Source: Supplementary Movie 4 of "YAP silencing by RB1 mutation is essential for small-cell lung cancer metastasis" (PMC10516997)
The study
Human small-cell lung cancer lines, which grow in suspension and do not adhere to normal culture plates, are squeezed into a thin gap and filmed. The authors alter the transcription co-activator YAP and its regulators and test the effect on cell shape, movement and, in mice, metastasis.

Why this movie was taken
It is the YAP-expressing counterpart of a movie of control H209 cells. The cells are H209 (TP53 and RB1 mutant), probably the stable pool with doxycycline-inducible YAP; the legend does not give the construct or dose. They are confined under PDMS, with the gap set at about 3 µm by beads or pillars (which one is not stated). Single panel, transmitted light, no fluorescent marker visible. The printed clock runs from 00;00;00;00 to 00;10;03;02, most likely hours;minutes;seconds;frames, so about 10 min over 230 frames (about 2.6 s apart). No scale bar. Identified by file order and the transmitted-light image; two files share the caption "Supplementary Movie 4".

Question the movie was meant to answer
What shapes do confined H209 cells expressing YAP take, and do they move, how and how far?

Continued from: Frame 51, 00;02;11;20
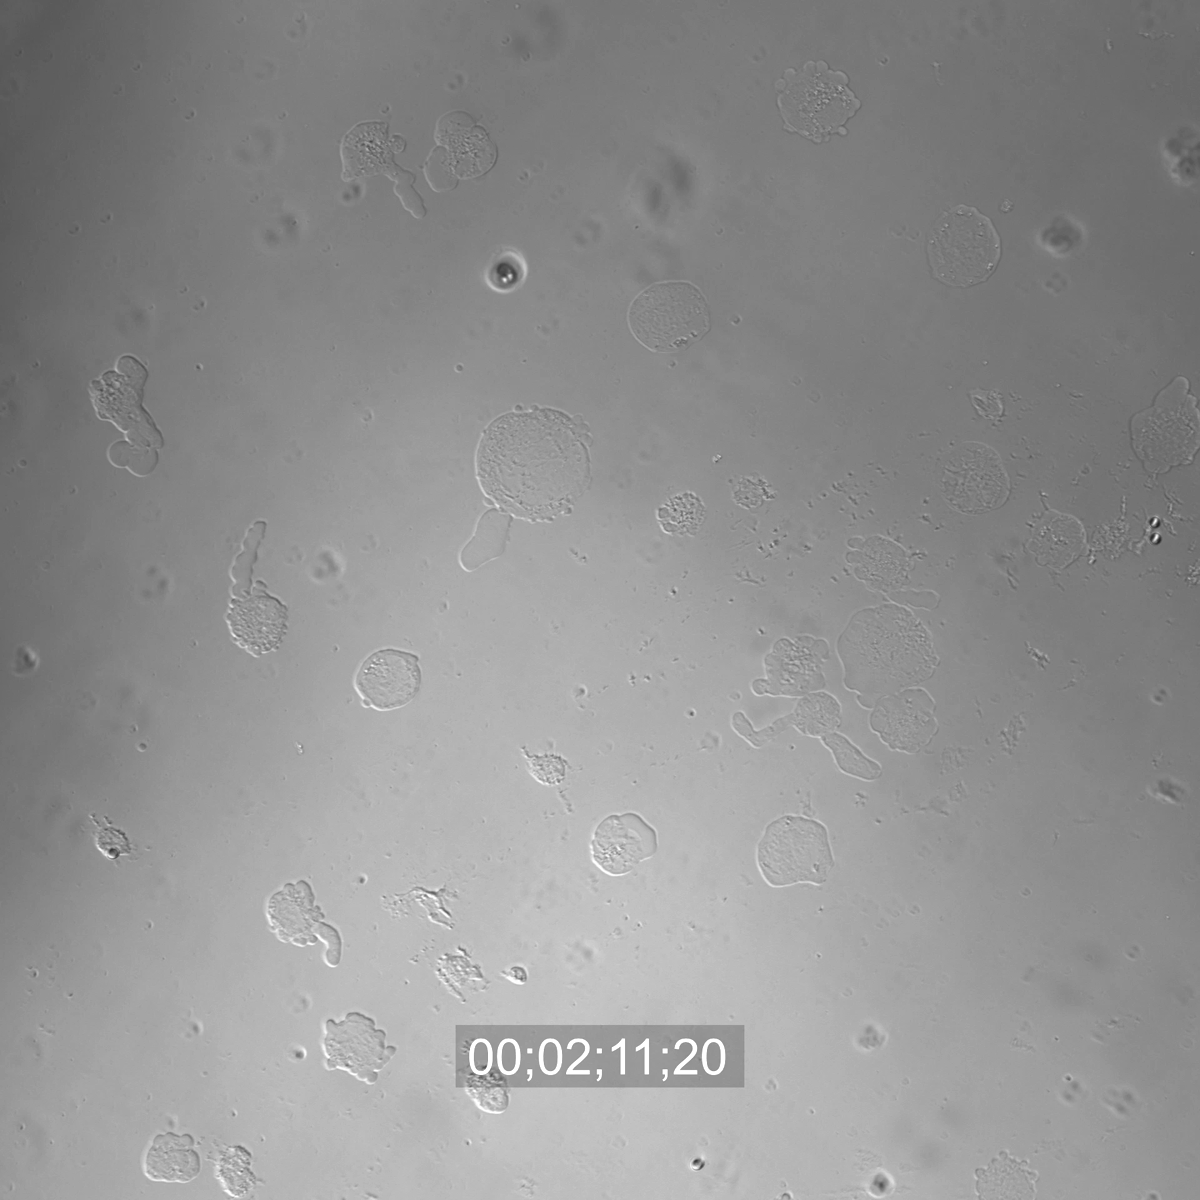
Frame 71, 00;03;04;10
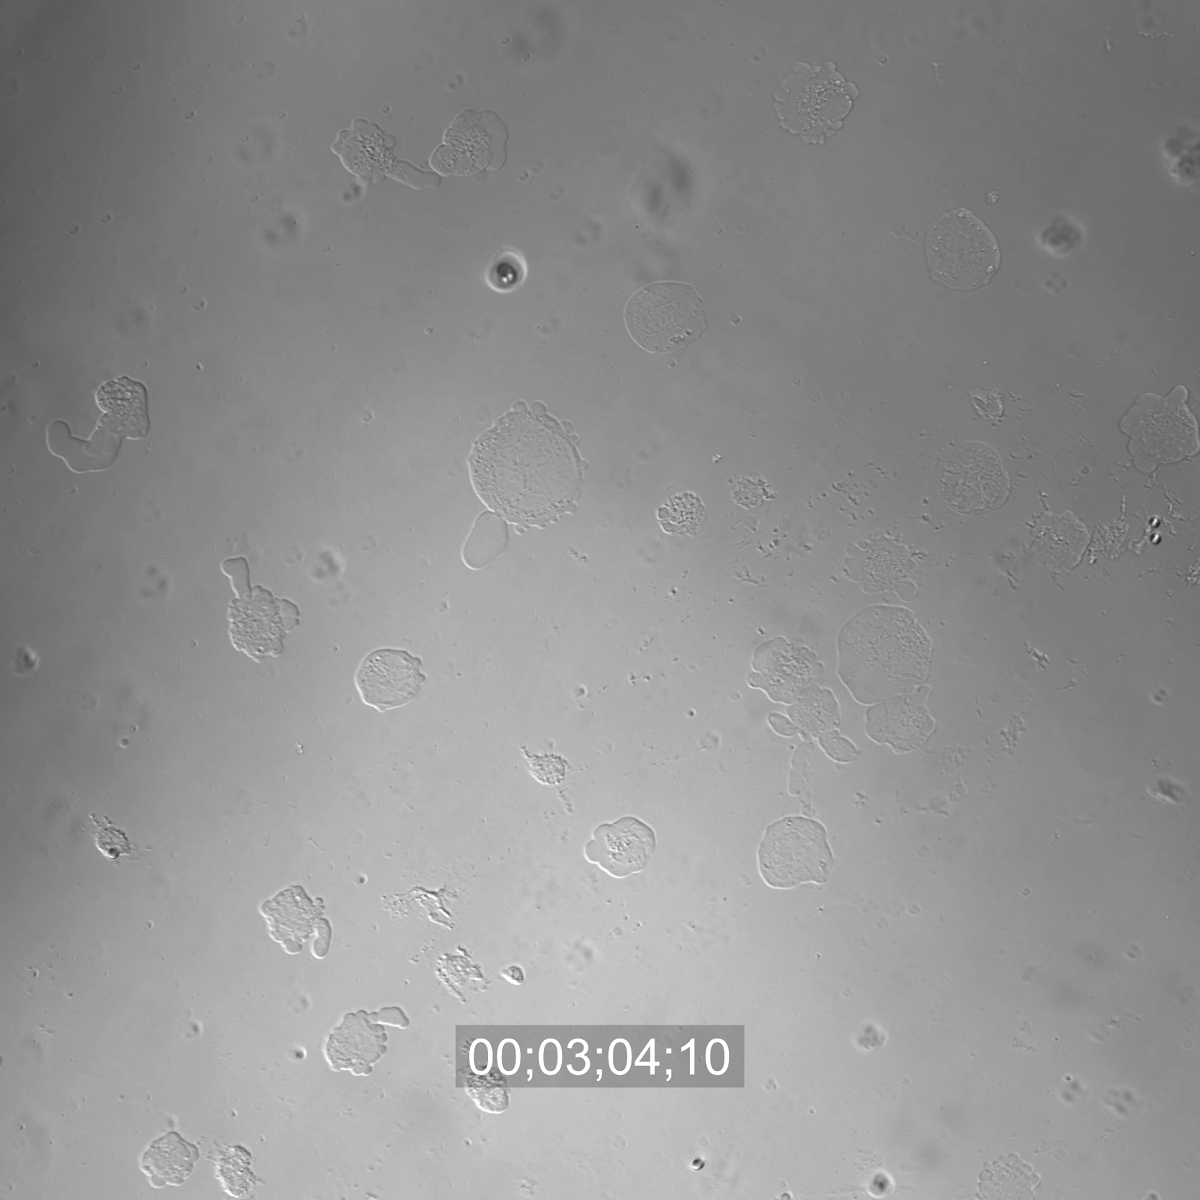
The cells are reeling in old lobes while opening new ones, so cortical contraction and failure continue side by side in the same cell. The central cluster cell draws both opposed lobes back to short, rounded stubs, then fills a third, slender lobe from a small bleb between them in the last 8 s. The left-hand cell shortens its beaded lobe as a bleb opens on its flank. The bleb-ringed cell below the lower-left one also turns to a single outlet: one upper bleb lengthens into a bent lobe, again mostly in the last 8 s, far faster than the retractions. That asymmetry fits pressure-driven filling followed by slower myosin-powered withdrawal.

The compact cell's clear bulge travels round the edge through the right and lower margins to the left, with granules filling the sites it leaves. The giant cell gains a fringe of small blebs while its lobe rounds without advancing.

The far-left cell is the most polarised: it absorbs its upper lobe and lengthens the opposite one sideways. Its granular body has shifted only slightly, so this may be redistribution rather than migration.

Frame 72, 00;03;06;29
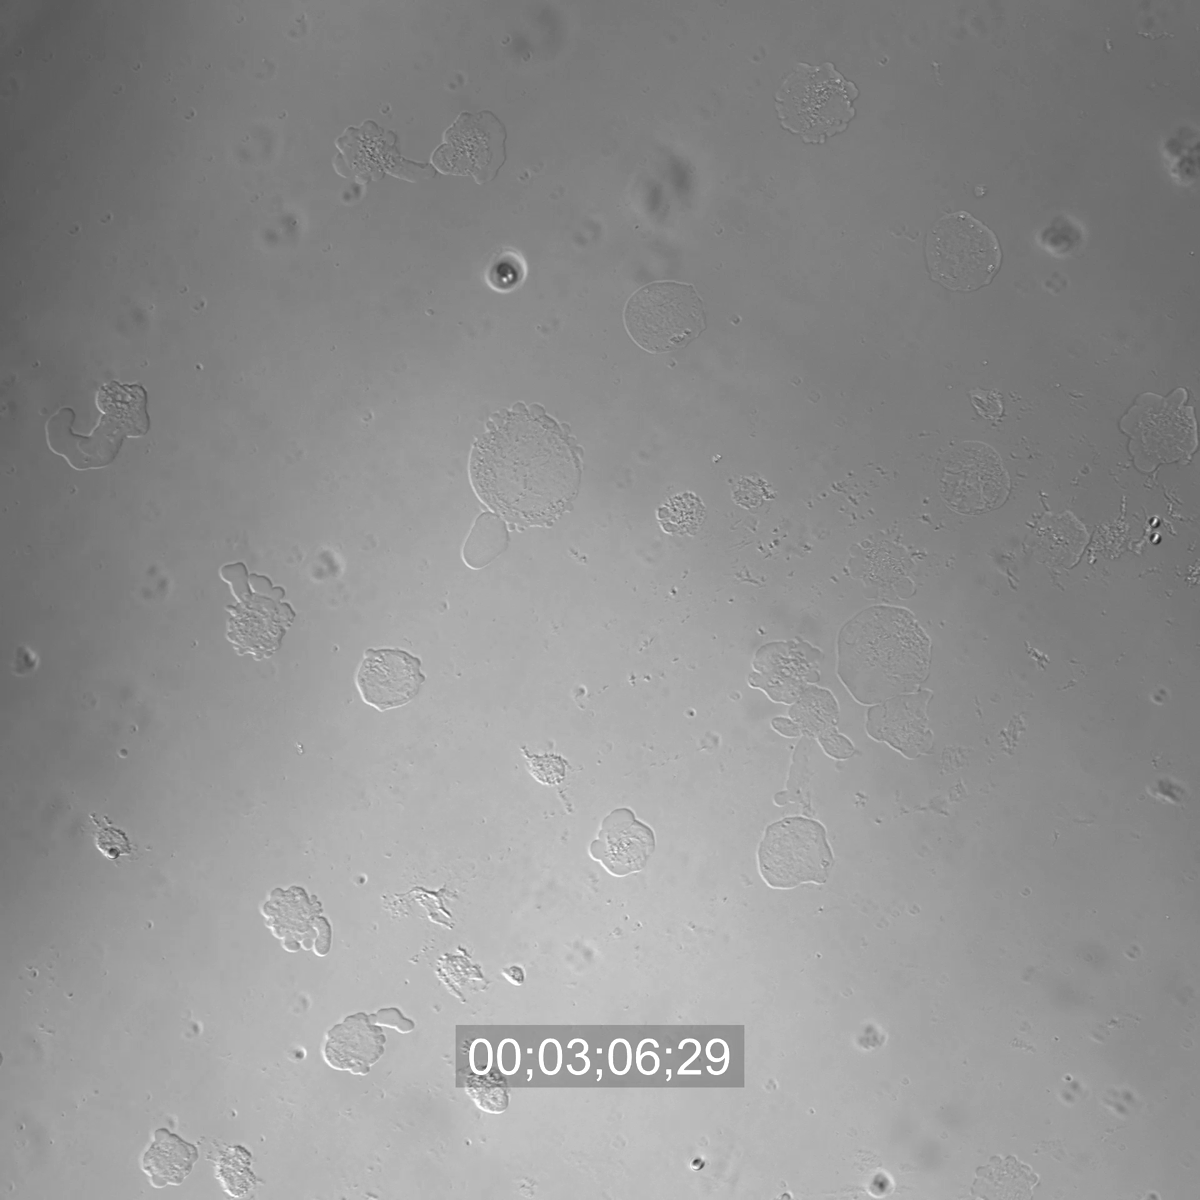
Several cells suffer fresh cortical failures almost together, and most of these are round blebs on the body, not extensions of existing lobes. The lower-left cell changes from a mostly low, uneven outline to a scalloped ring of blebs while keeping its curved lobe, so that lobe no longer relieves pressure across the cell. The left-hand cell refills its clear flank bleb with granules as a chain of new clear blebs opens nearer its lobe base; detachment has probably spread sideways while contraction closes the older site. The compact cell opens a second clear bulge while keeping its first, the new one next along the edge in the direction the older one has been moving.

The bleb-ringed cell's lobe only lengthens and bends slightly, so its fast filling phase is probably ending. The giant cell's lobe and the smooth discs barely change, and no body travels. The change is not abnormally fast: the two views are neighbouring exposures about 8 s apart, although the clock moves on by less than 3 s, and that is long enough for a small bleb to expand.

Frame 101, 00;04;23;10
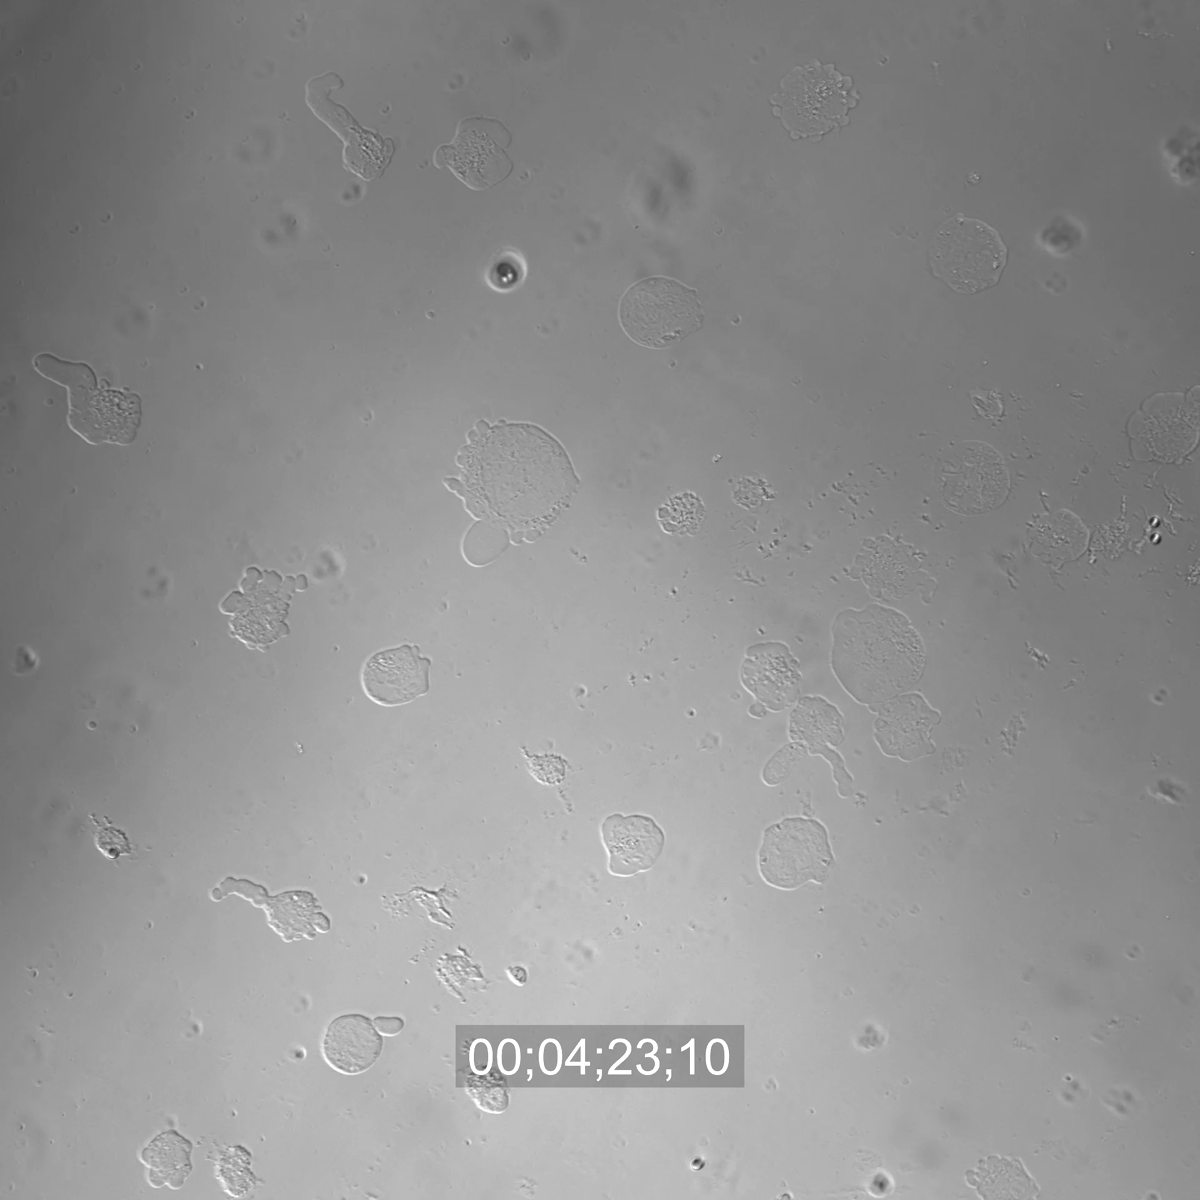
The cells are reversing their outlets while their bodies remain nearly in place. The lower-left cell opens a long, beaded lobe on the side opposite its old one, mostly within about 13 s (3:33 to 3:46), then elongates it more slowly; its old lobe shrinks to a round bleb. The upper-left cell likewise draws in the lobe that had reached its neighbour and sends out a long one pointing away. Fast filling followed by slowing fits pressure escaping through a cortical breach until new cortex resists it.

Blebbing also ends locally. By 3:46 the bleb-ringed cell smooths into a disc but keeps a shortened lobe, so the cortex has probably resealed around the body. The left-hand smooth disc does the opposite in a small way, raising a few low bumps along one side. In the giant cell, the bleb fringe moves from the top to the left flank, suggesting that cortical weakness migrates around the edge.

The far-left cell shows the clearest internal transport: granules fill its formerly clear lobe as a narrower one opens upward. The body shifts slightly, but repeated redirection still argues against sustained migration.

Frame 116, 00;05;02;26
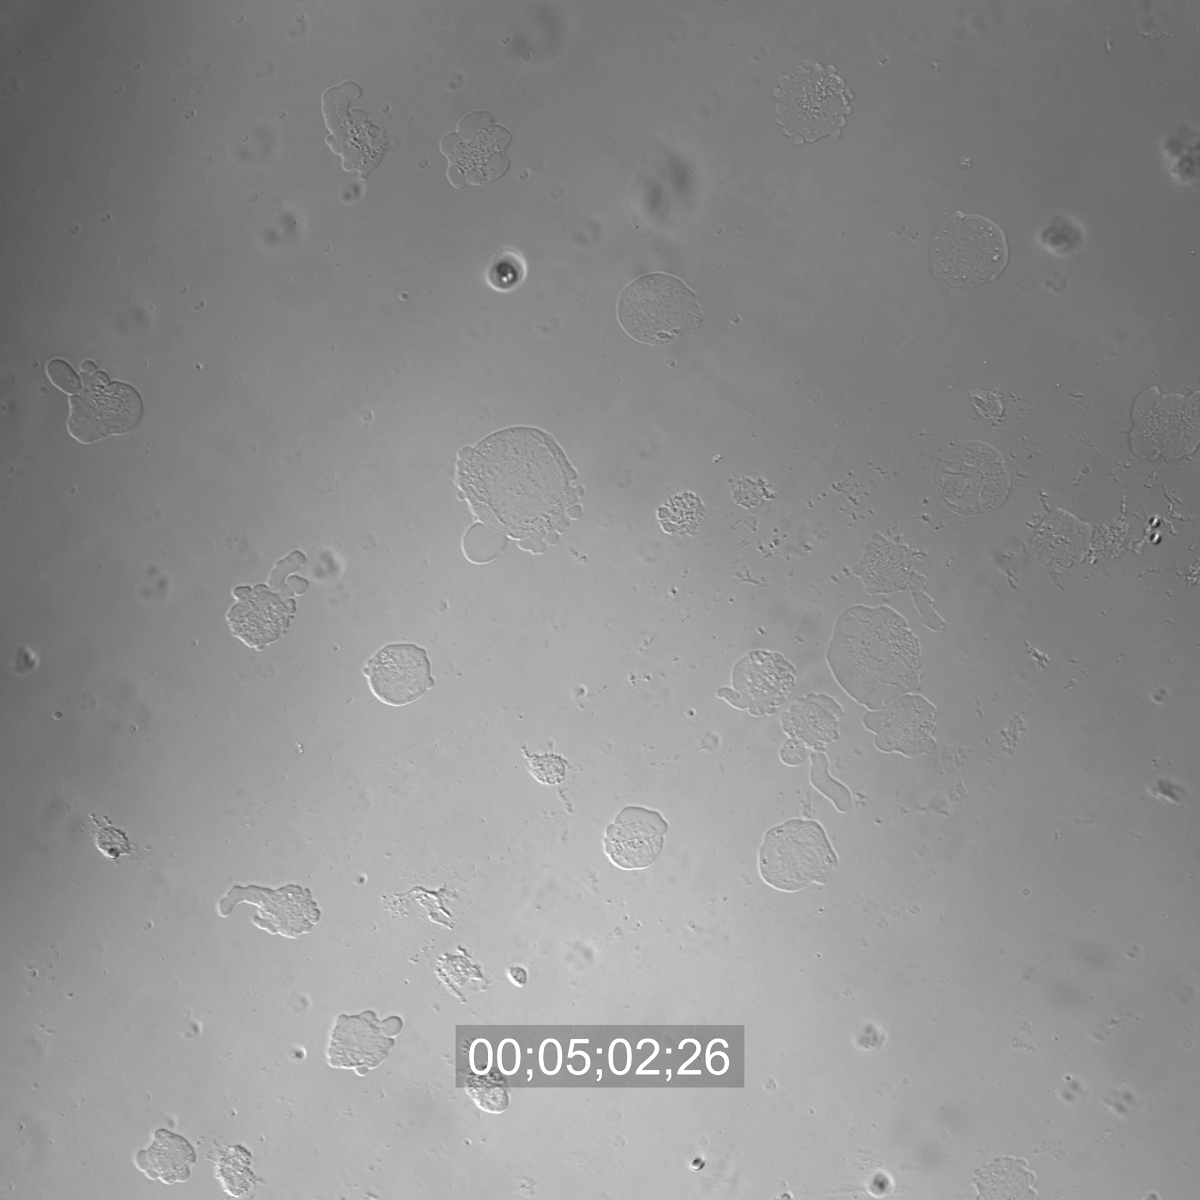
The cells show that cortical resealing is temporary. The bleb-ringed cell, smooth at the start of this interval, raises low bumps by 4:36 and is blebbing around its edge by 4:44 while its remaining lobe shrinks to a round bud. Contraction pulling the lobe in may repressurise the body, although fresh cortical weakening would look similar.

Old lobes are reabsorbed in two ways. The upper-left and lower-left cells shorten and widen theirs as granules enter the base, probably because the old cortical barrier at the neck has opened. The far-left cell instead keeps its narrow neck, reduces its lobe to an oval and opens small blebs beside it.

Cortical weakness still travels around the edge: the compact cell's clear bulge passes from left to top to upper right, and the giant cell's fringe shifts to its lower right flank. The left-hand cell and a cell above the cluster push out new lobes, yet their bodies barely move, so shape change still exceeds migration.

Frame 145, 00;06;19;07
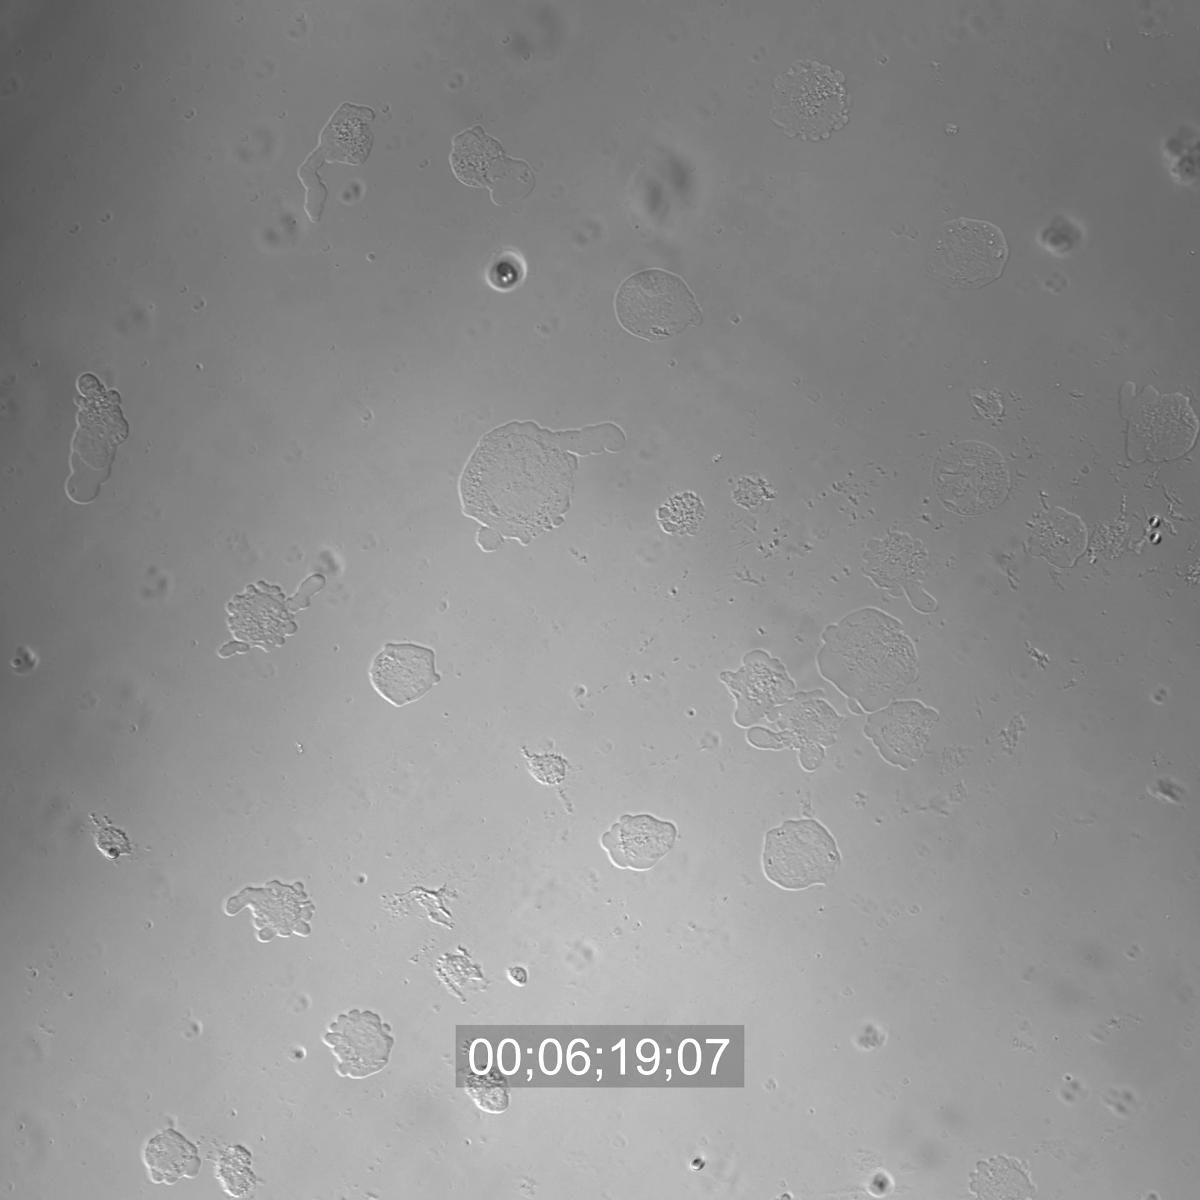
The cells are reversing polarity again, and even the longest-lived outlet gives way. The giant cell sends a new lobe from its opposite upper side, mostly between 5:52 and 6:19, while its old lobe shrinks to a small bleb and its left flank smooths. Its cortex has probably failed at a new site while contraction empties the old one. The far-left and upper-left cells also exchange upper lobes for long downward ones, leaving granules gathered at the opposite end.

The bleb-ringed cell shows how brief an outlet can be: a narrow lobe fills within one 8 s step by 5:29, keeps a slender stalk until about 5:45, is down to a small bleb by 6:08, and the cell is again ringed by low blebs at 6:19. Filling in seconds and withdrawing over about half a minute is the usual bleb asymmetry.

The compact cell's clear bulge continues from upper right through the right and lower margins to the left. This resembles the circus movements known in other blebbing cells, where detachment spreads along one side while cortex rebuilds behind.

Bodies still hardly travel, probably because each reversal cancels the last.

